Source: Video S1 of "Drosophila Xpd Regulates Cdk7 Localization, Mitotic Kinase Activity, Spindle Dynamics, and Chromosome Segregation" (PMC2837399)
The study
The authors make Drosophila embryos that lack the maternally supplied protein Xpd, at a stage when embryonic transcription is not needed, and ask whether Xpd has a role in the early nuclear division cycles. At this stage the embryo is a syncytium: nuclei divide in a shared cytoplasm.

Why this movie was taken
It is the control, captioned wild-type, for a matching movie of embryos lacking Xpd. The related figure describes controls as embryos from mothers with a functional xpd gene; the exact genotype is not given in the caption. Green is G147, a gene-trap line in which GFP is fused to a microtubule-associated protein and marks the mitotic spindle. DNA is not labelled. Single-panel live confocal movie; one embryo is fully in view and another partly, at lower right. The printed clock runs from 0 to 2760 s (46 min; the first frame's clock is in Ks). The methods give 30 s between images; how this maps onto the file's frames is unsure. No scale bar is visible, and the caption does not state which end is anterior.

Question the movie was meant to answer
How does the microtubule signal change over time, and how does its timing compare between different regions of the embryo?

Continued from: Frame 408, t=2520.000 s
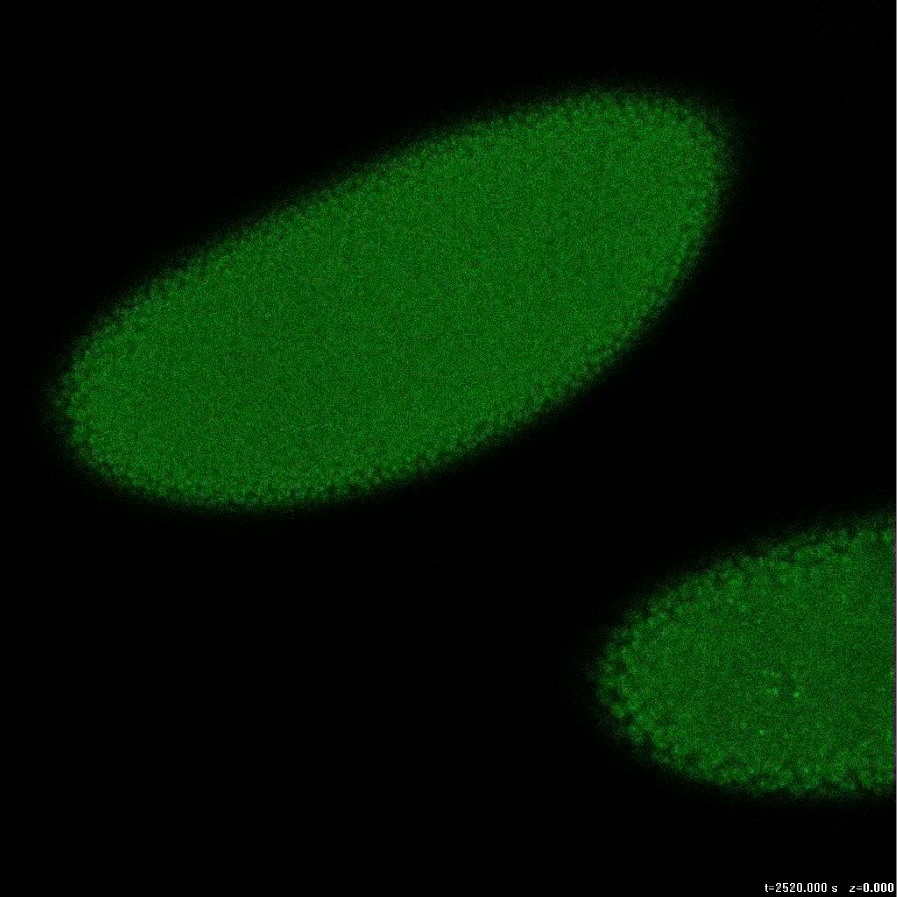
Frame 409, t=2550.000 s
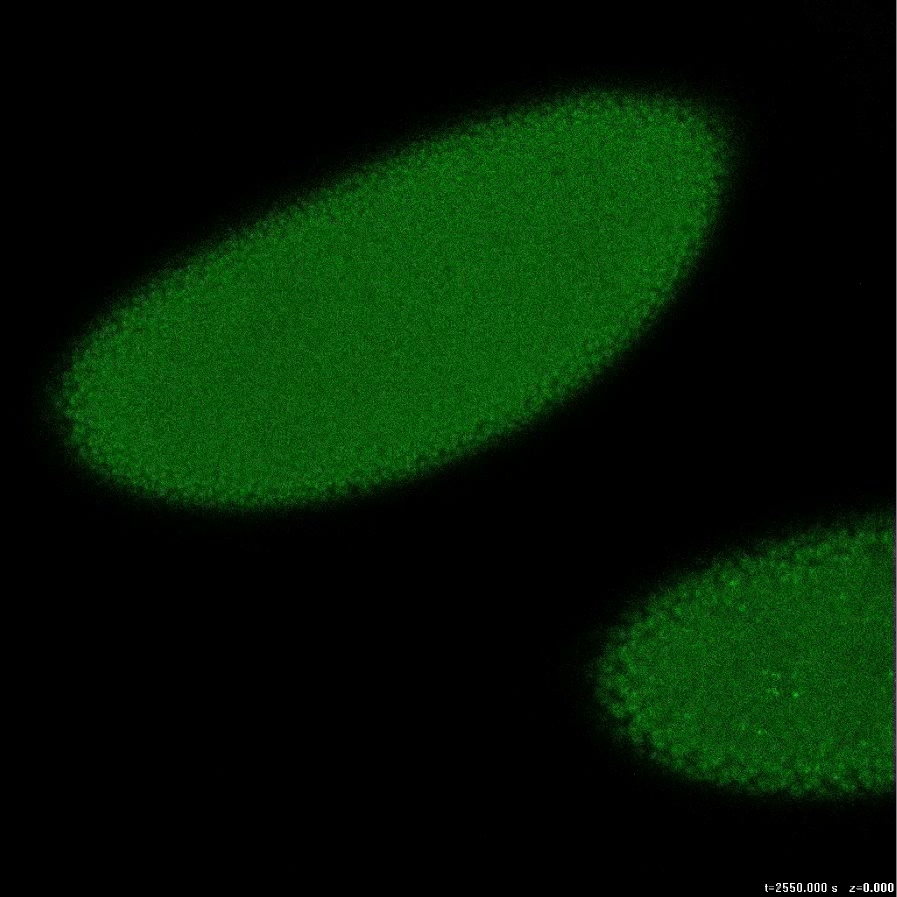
Both embryos stay in interphase, and neither changes by more than the flicker between neighbouring frames over these 30 s. G147 forms no paired clusters or spindles, so Cdk1 activity is probably still below the level needed for mitotic entry. The complete embryo's nuclei are now about eight minutes past anaphase and the neighbour's about nine and a half, still short of the time at which clusters last returned, so this wait alone does not show further slowing.

In the complete embryo, loose microtubule arrays keep G147 nearly even across the centre and in small, packed domains at the edge, with no regional lead or lag to read. The neighbour's edge domains keep the softer, more solid look noted before, so that change was not a one-frame fluctuation, but it has not progressed to clear clusters. Its central bright points persist in much the same places, as stable structures such as free centrosomes would.

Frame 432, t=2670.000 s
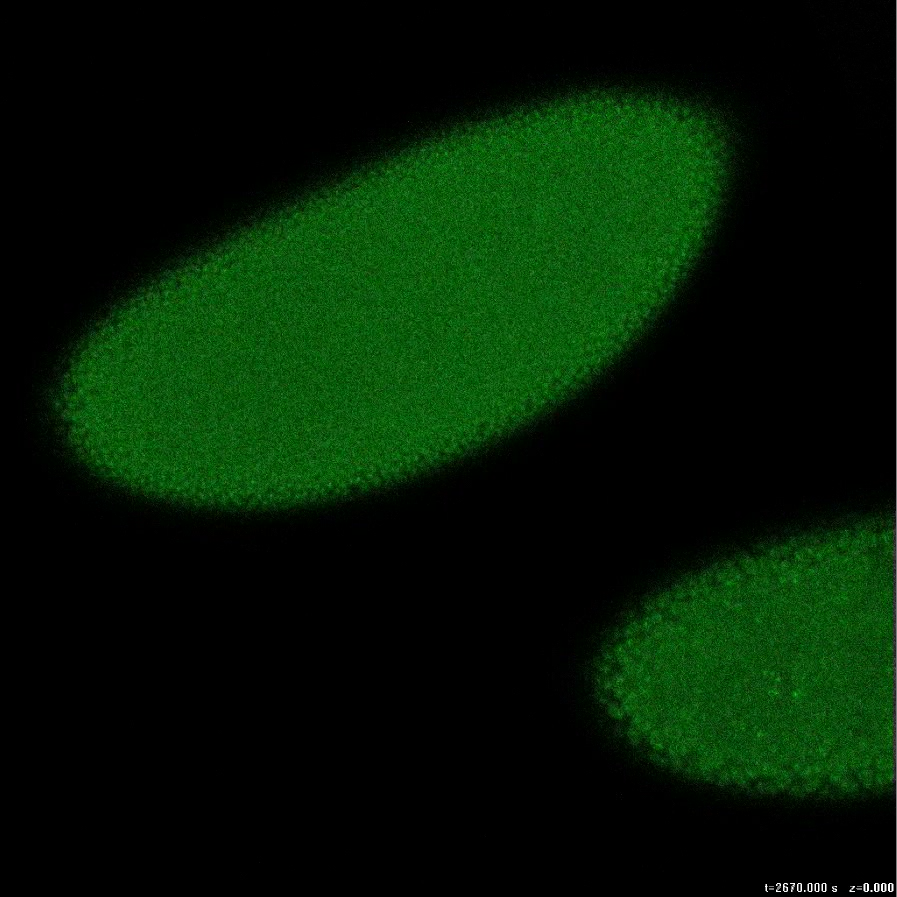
Both embryos are still in interphase, and G147 has gathered into no clear paired clusters or spindles, so Cdk1 activity probably remains too low for mitotic entry. The neighbour is now about eleven and a half minutes past anaphase, close to when its clusters last returned; the complete embryo, at ten minutes, is still short of that point. Any further slowing should soon become measurable, but is not yet shown.

In the complete embryo, loose microtubule arrays keep the centre even, while the edge domains soften slightly and the clefts between them become shallower, as happened before earlier mitoses. No region leads. The neighbour's edge domains look a little more irregular, perhaps as centrosomes separate, and its central bright points persist.

One caution on my cycle numbers: if the neighbour is one division behind, the equivalent cycle took it about 17 minutes against 14 in the complete embryo, so duration alone cannot identify the cycle.

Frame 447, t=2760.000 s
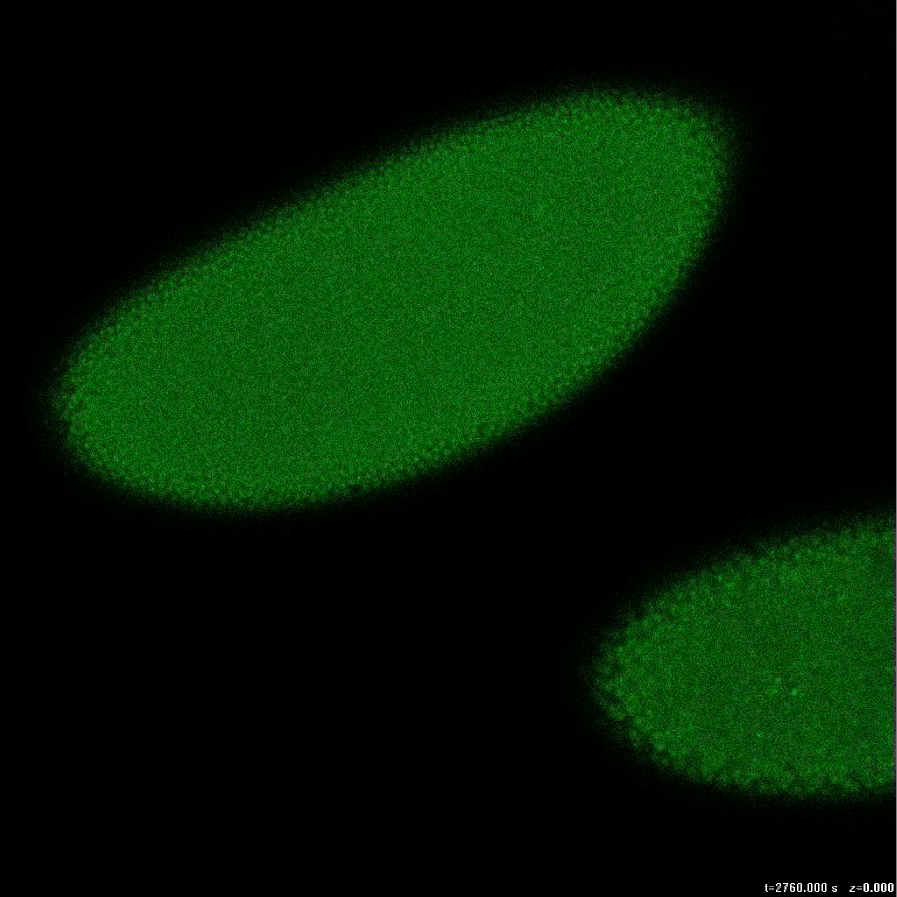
Both embryos end the movie in interphase, with Cdk1 activity probably still too low for mitotic entry. G147 forms no clear paired clusters or spindles. In the neighbour, the edge domains become slightly smoother and more solid, perhaps as centrosomes rearrange their arrays, while a few of the central bright points still stand out. It is now about thirteen minutes past anaphase, just beyond the roughly twelve and a half after which clusters last returned, so its interphase is probably lengthening again, though by an amount the movie ends too soon to measure. The complete embryo, at eleven and a half minutes, is only reaching that point; its small edge domains persist and no region leads.

As a control, the complete embryo shows orderly bipolar spindles through successive mitoses, about 14, then 16 minutes apart. Nuclei between the middle and the right-hand end repeatedly lag, by about 30, 50 and 60 s at the three exits and by about 55 and 70 s at the two entries seen. This is consistent with mitotic waves that slow modestly as cycles lengthen.

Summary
Nuclei in these syncytial embryos share cytoplasm and divide without cytokinesis. Probably under rising and falling Cdk1 activity, microtubules alternate between loose interphase arrays and compact bipolar spindles. G147 reports this as soft domains that contract into paired clusters, become spindles, stretch into rods and leave short midzone bars.

The complete embryo starts in prometaphase, reaches anaphase at about 180 to 210 s and is in interphase by 450 s. Clusters return at about 810 s, with anaphase from about 1020 to 1080 s. A third mitosis begins near 1770 s, reaches anaphase at about 2040 to 2070 s and ends by 2250 s; interphase then lasts to 2760 s. These mitoses fall about 14, then 16 minutes apart. Spindles on the visible face rise from about 125 to 236 to 450, probably mitoses 10 to 12, and metaphase spindles shorten by about a quarter each time.

The neighbouring embryo, probably one division behind, runs its own clock: telophase at 0 s, then anaphases near 900 and 1980 s. No gross spindle defect is visible at this resolution.

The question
The movie answers this partly. The change over time is clear: G147 concentrates in spindles in three successive mitoses and disperses between them (0, 960 and 1980 s against 720, 1500 and 2250 s). Timing differs by region: nuclei between the middle and right-hand end of the complete embryo lag by about 30, 50 and 60 s at the three exits and by about 55 and 70 s at the two entries seen. The left half and right-hand tip lead, consistent with mitotic waves that start near both poles (PMC3813724). Buds that are probably pole cells suggest the left-hand end is posterior. The size of the lag is limited by 30 s sampling, curvature and one embryo. Interphase timing cannot be compared by region, and without the Xpd-lacking movie no effect of Xpd can be judged.

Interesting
1. The same region lags in three mitoses. Comparing like with like, its delay grows only modestly, in line with reports that wave speed falls each cycle (PMC3813724). It may lie farthest from where Cdk1 activation starts, or have locally different nuclear density. I am confident of the lag, less of its growth. A Cdk1 activity sensor with a histone marker, imaged faster in several embryos, would test this.

2. A group of bright G147 points is clear in the neighbour from about 600 s to the end, outlasting two rounds of spindles, and a single such point sits near the right-hand end of the complete embryo in the first half of the movie. They may be free centrosomes, which can detach from nuclei or remain after damaged nuclei sink (PMC3154958). Persistence is well supported, identity is not. Centrosome and DNA markers with deeper optical sections would test it.

3. The neighbour, though probably younger, cycles no faster: about 17 then 17.5 minutes, against 14 then 16. Embryos may differ in maternal supply or health, so nuclear density alone may not set the pace. The intervals are fairly secure, the cause is a guess. Controlled temperature, nuclear counts and more embryos would test it.

